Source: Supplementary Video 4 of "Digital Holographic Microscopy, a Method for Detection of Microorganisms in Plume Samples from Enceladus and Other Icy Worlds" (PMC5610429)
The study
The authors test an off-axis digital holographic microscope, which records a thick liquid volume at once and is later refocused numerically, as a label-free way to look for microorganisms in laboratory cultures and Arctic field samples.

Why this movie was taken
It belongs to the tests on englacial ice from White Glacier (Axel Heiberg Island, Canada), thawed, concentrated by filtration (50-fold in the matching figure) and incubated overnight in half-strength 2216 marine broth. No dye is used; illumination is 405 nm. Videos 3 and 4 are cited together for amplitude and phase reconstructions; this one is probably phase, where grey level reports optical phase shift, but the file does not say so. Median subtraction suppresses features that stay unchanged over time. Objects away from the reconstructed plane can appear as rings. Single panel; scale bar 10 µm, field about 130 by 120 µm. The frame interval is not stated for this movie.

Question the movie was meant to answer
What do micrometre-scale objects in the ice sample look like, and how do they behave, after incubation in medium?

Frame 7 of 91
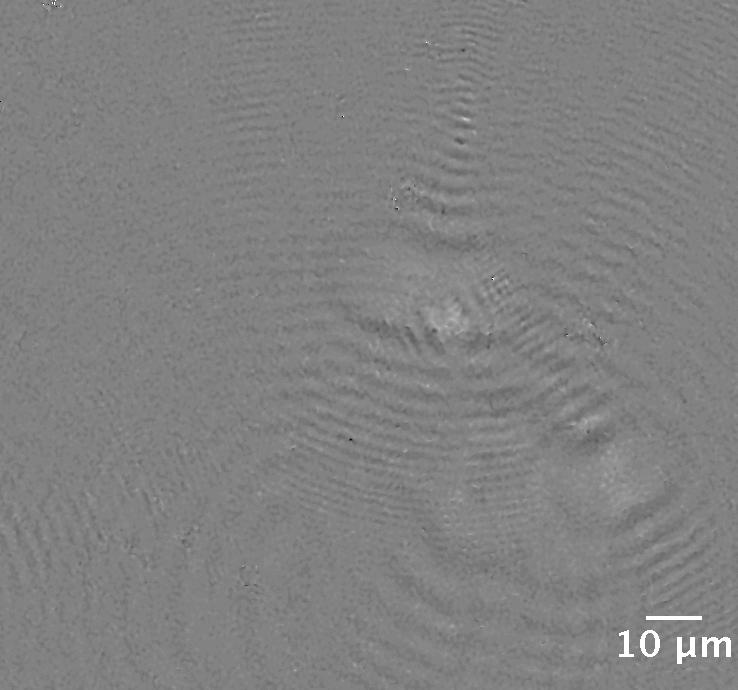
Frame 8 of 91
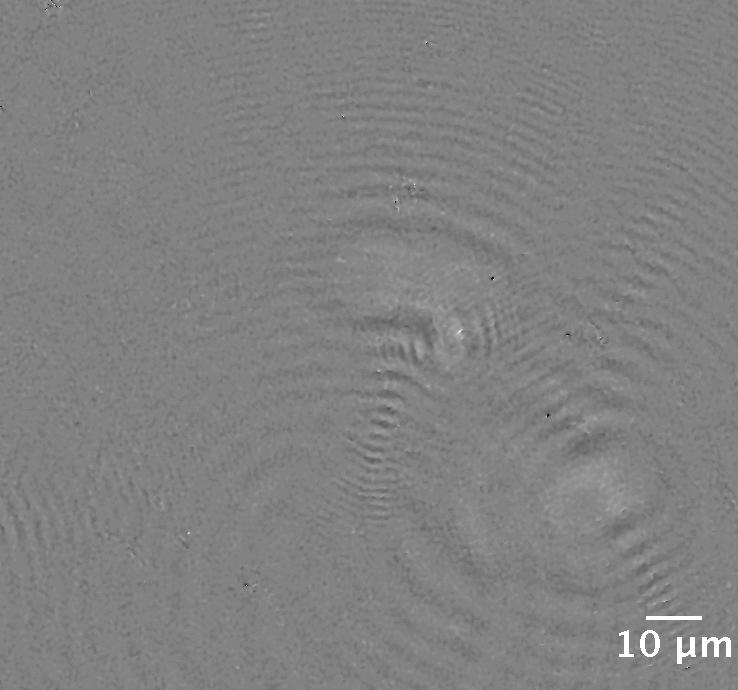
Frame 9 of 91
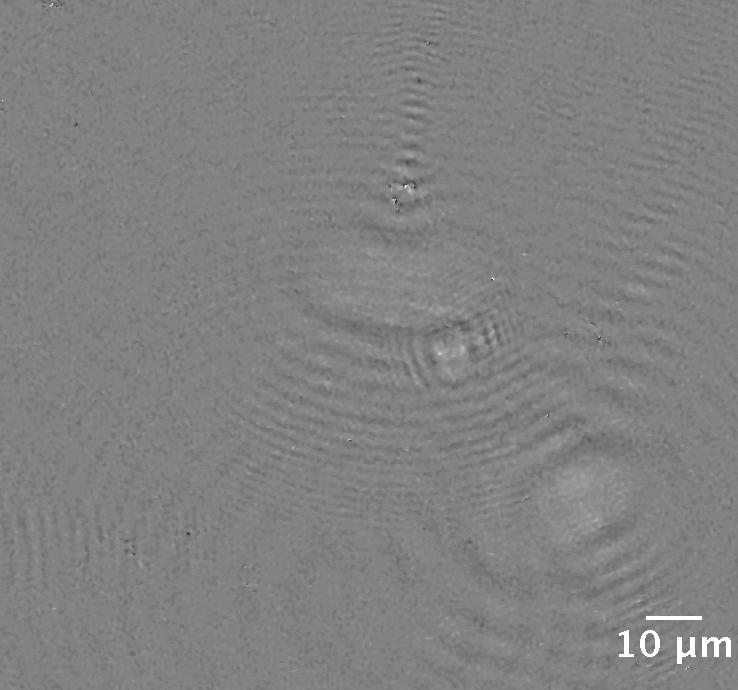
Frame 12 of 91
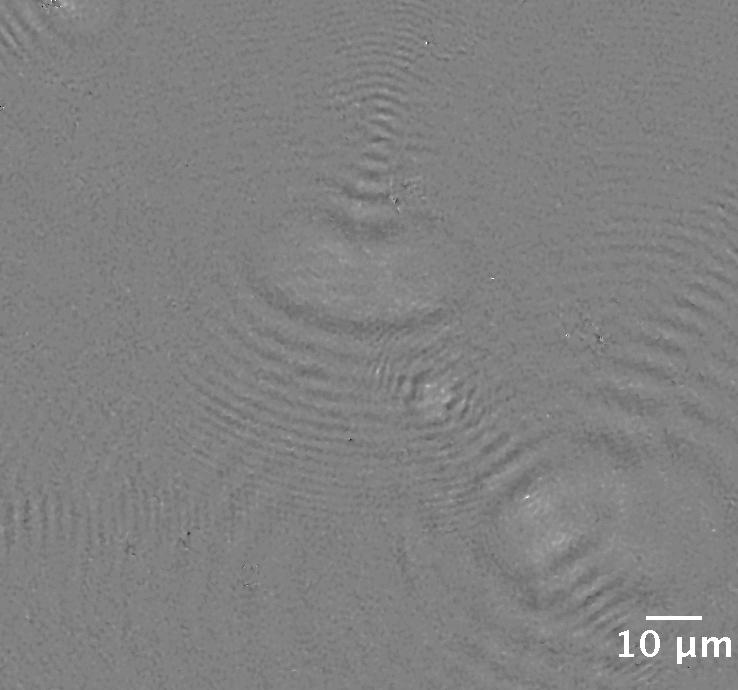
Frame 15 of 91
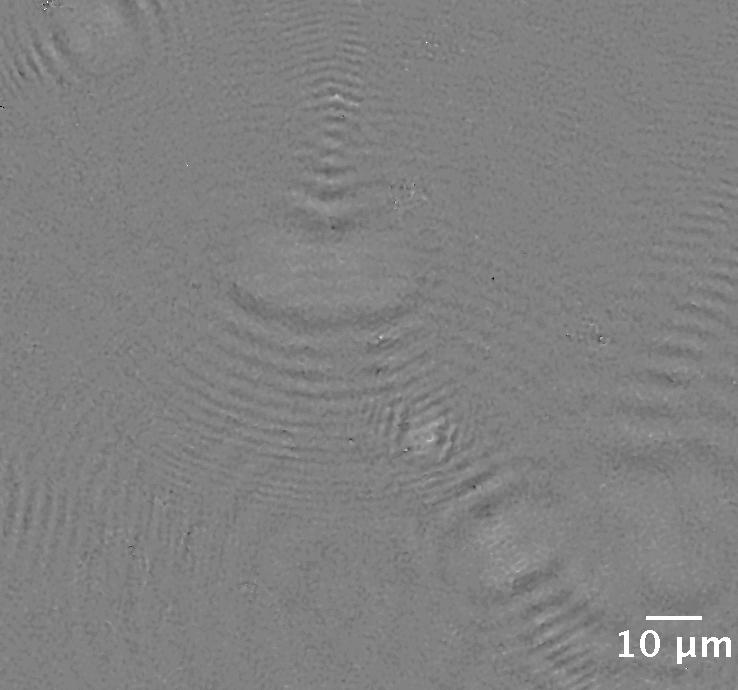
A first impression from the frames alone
A travelling body's paired fans swap sides at almost every new exposure, with occasional slips. Seen: a narrow stack of bands on one side and a broad fan on the other trade places repeatedly (frames 7, 8, 9, 11, 12, 16, 21, 23, 24, 26) while the body keeps its course. The two sides are nearly symmetric at frame 18. Established: in flagellated swimmers the body counter-rotates against the flagella. Inference: a curved or helical cell rolls once per roughly two exposures, or faster and aliased. The slips would be the small mismatch between roll rate and recording rate. If so, an unfocused, label-free hologram reports body roll, and so indirectly flagellar torque. Rivals are a bent grain tumbling in flow, or sideways wobble without a roll.

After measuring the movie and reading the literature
A bent swimming chain appears to roll
Refocusing one blurred object in two published videos of the same recording shows a swimming, bent filament 24 micrometres long whose bend changes sides in 22 of 25 steps between recorded pictures, most likely because the whole filament rolls about its long axis.

What could not be tested comes first. This is one body in one recording. There are no killed cells, no faster recording and no raw holograms, and the direct measurement of depth did not settle the question. The finding is therefore a well-supported shape change with a likely, not proven, cause.

The first reader saw two unequal fringe fans changing sides around a blurred travelling body and guessed that a curved cell was rolling. A quarter of the stored frames are copies; with these removed, the swap remains between real exposures, in this movie and in Video 3, the amplitude view of the same recording.

Combining the two videos into an approximate optical field brings the body into focus about 220 micrometres from the displayed plane. It is a thin, curved filament, 24 micrometres long, kinked two thirds along, perhaps two cells end to end. The fans are the blurred image of this bend.

In focus, the bow changes side in 22 of 25 steps, by up to 3.4 micrometres either way, at constant length. The kink and the bend of the longer part reverse together (r = 0.98), and the tilt mode is extreme when the bow vanishes (p = 0.0008). A nearly rigid body rolling and slightly precessing explains this most simply. A to-and-fro hinge does not; a coordinated bending wave is not strictly excluded.

Of four other bodies refocused, one bent body reversed its bow once in eight exposures, and three straight rods showed no such change. The straight rods show that the flips are not an optical artefact, but cannot show whether those rods roll. The bodies move in different directions, which argues against simple flow.

Several measurements weaken the case. The depth bow is borderline (p about 0.05-0.07), about half the expected size and partly tied to the in-plane bow. A stronger depth tilt is probably astigmatism and was discarded. A steady roll explains only 69% of the bow. With about 171 degrees per exposure on average, rate and direction are hidden by aliasing.

The source paper reports strong motility and zigzag tracks, and Fig. 5 shows similar fans, but I found no mention of roll, bent chains or swapping. Body counter-rotation is known, with Helicobacter the nearest opened case; wobble of elongated cells has been simulated. What remains new is the setting and the recovery from published videos. Flagellar torque is inference only.

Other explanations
1. Active or passive flexing, including a two-mode bending wave (about 18%). For: depth evidence is weak and a coordinated flex would also link kink and front bend. Against: constant length; a ring, not a line. No flex model was fitted.
2. Sideways wobble or yaw without roll (about 3%). Against: the refocused bend itself reverses.
3. Passive turning of a bent body or grain in flow (about 3%). Against: regular flips with the axis kept near the path, uniform thin filament. Five tracked bodies move differently, in um per exposure, x and y down: main (-3.2, -0.6), B (-3.5, +2.1), C (+3.4, +0.5), D (+1.0, -0.2), E (-1.7, +2.3). They lie at different depths, so depth-dependent flow is not strictly excluded, but main and B are only about 40 um apart in depth and differ, and D and E break a simple shear pattern.
4. Defocus, encoding or median-subtraction artefact (about 1%). Against: flips persist in focus and 3 of 3 straight rods lack them. Straight rods cannot report roll, so they control for artefact only, not for rolling.
Slips: common timing jitter is not excluded. Step sizes of the main body do not track those of the 4 others (r = -0.02 to 0.26); phase advance against own step, r = 0.30, is inconclusive.

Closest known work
Nearest opened: PMC10058440 (passages), review of Helicobacter motility. At 100-200 fps and 100x, body rotation appears as an oscillation on the track, with the body counter-rotating against the flagellar bundle. Same: roll of a non-straight swimming body. Differs: focused, resolved in time, known species. What is left as new: only the setting (glacier-ice enrichment, a long bent chain) and recovering it by refocusing published amplitude and phase videos.
PMC7940165 (passages): simulated elongated cells wobble, that is, the body axis precesses about the swimming direction. Simulated, no holography.
PMC4728210 (keyword passages): sea-ice holography; no body-roll passage found.
PMC11902266 (keyword passages): label-free field life detection; only reference titles matched, including holography of rotating colloids and of E. coli runs and tumbles (not opened).
Abstracts only: PMC7332011, PMC11051601.

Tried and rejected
Axial tilt as proof of roll: rejected. It follows bow at r = -0.96, but a local-slope term (kappa 7.0 um, within-frame r = 0.87) takes this to -0.08. The astigmatism reading is itself inferred: the between-frame check gave r = 0.25 only.
Synthetic control: ideal optics, no noise; it recovered an imposed 10 um tilt as about 7 um and gave none for a flat filament. It does not cover aberrations.
Common timing jitter: no support.
Rate, sense, handedness and torque: not obtainable (aliasing, unstated interval).
Not run, because the 40 calls are used: fitting a flex model against a roll model, and refocusing Videos 1 and 2 (Video 2 has no paired phase movie).
Failures: a check returned nothing and was rewritten; some a check crops cut the body (a check is whole). First exposures of tracks B, C and D, the depth of C, and C at exposure 8 are unreliable.

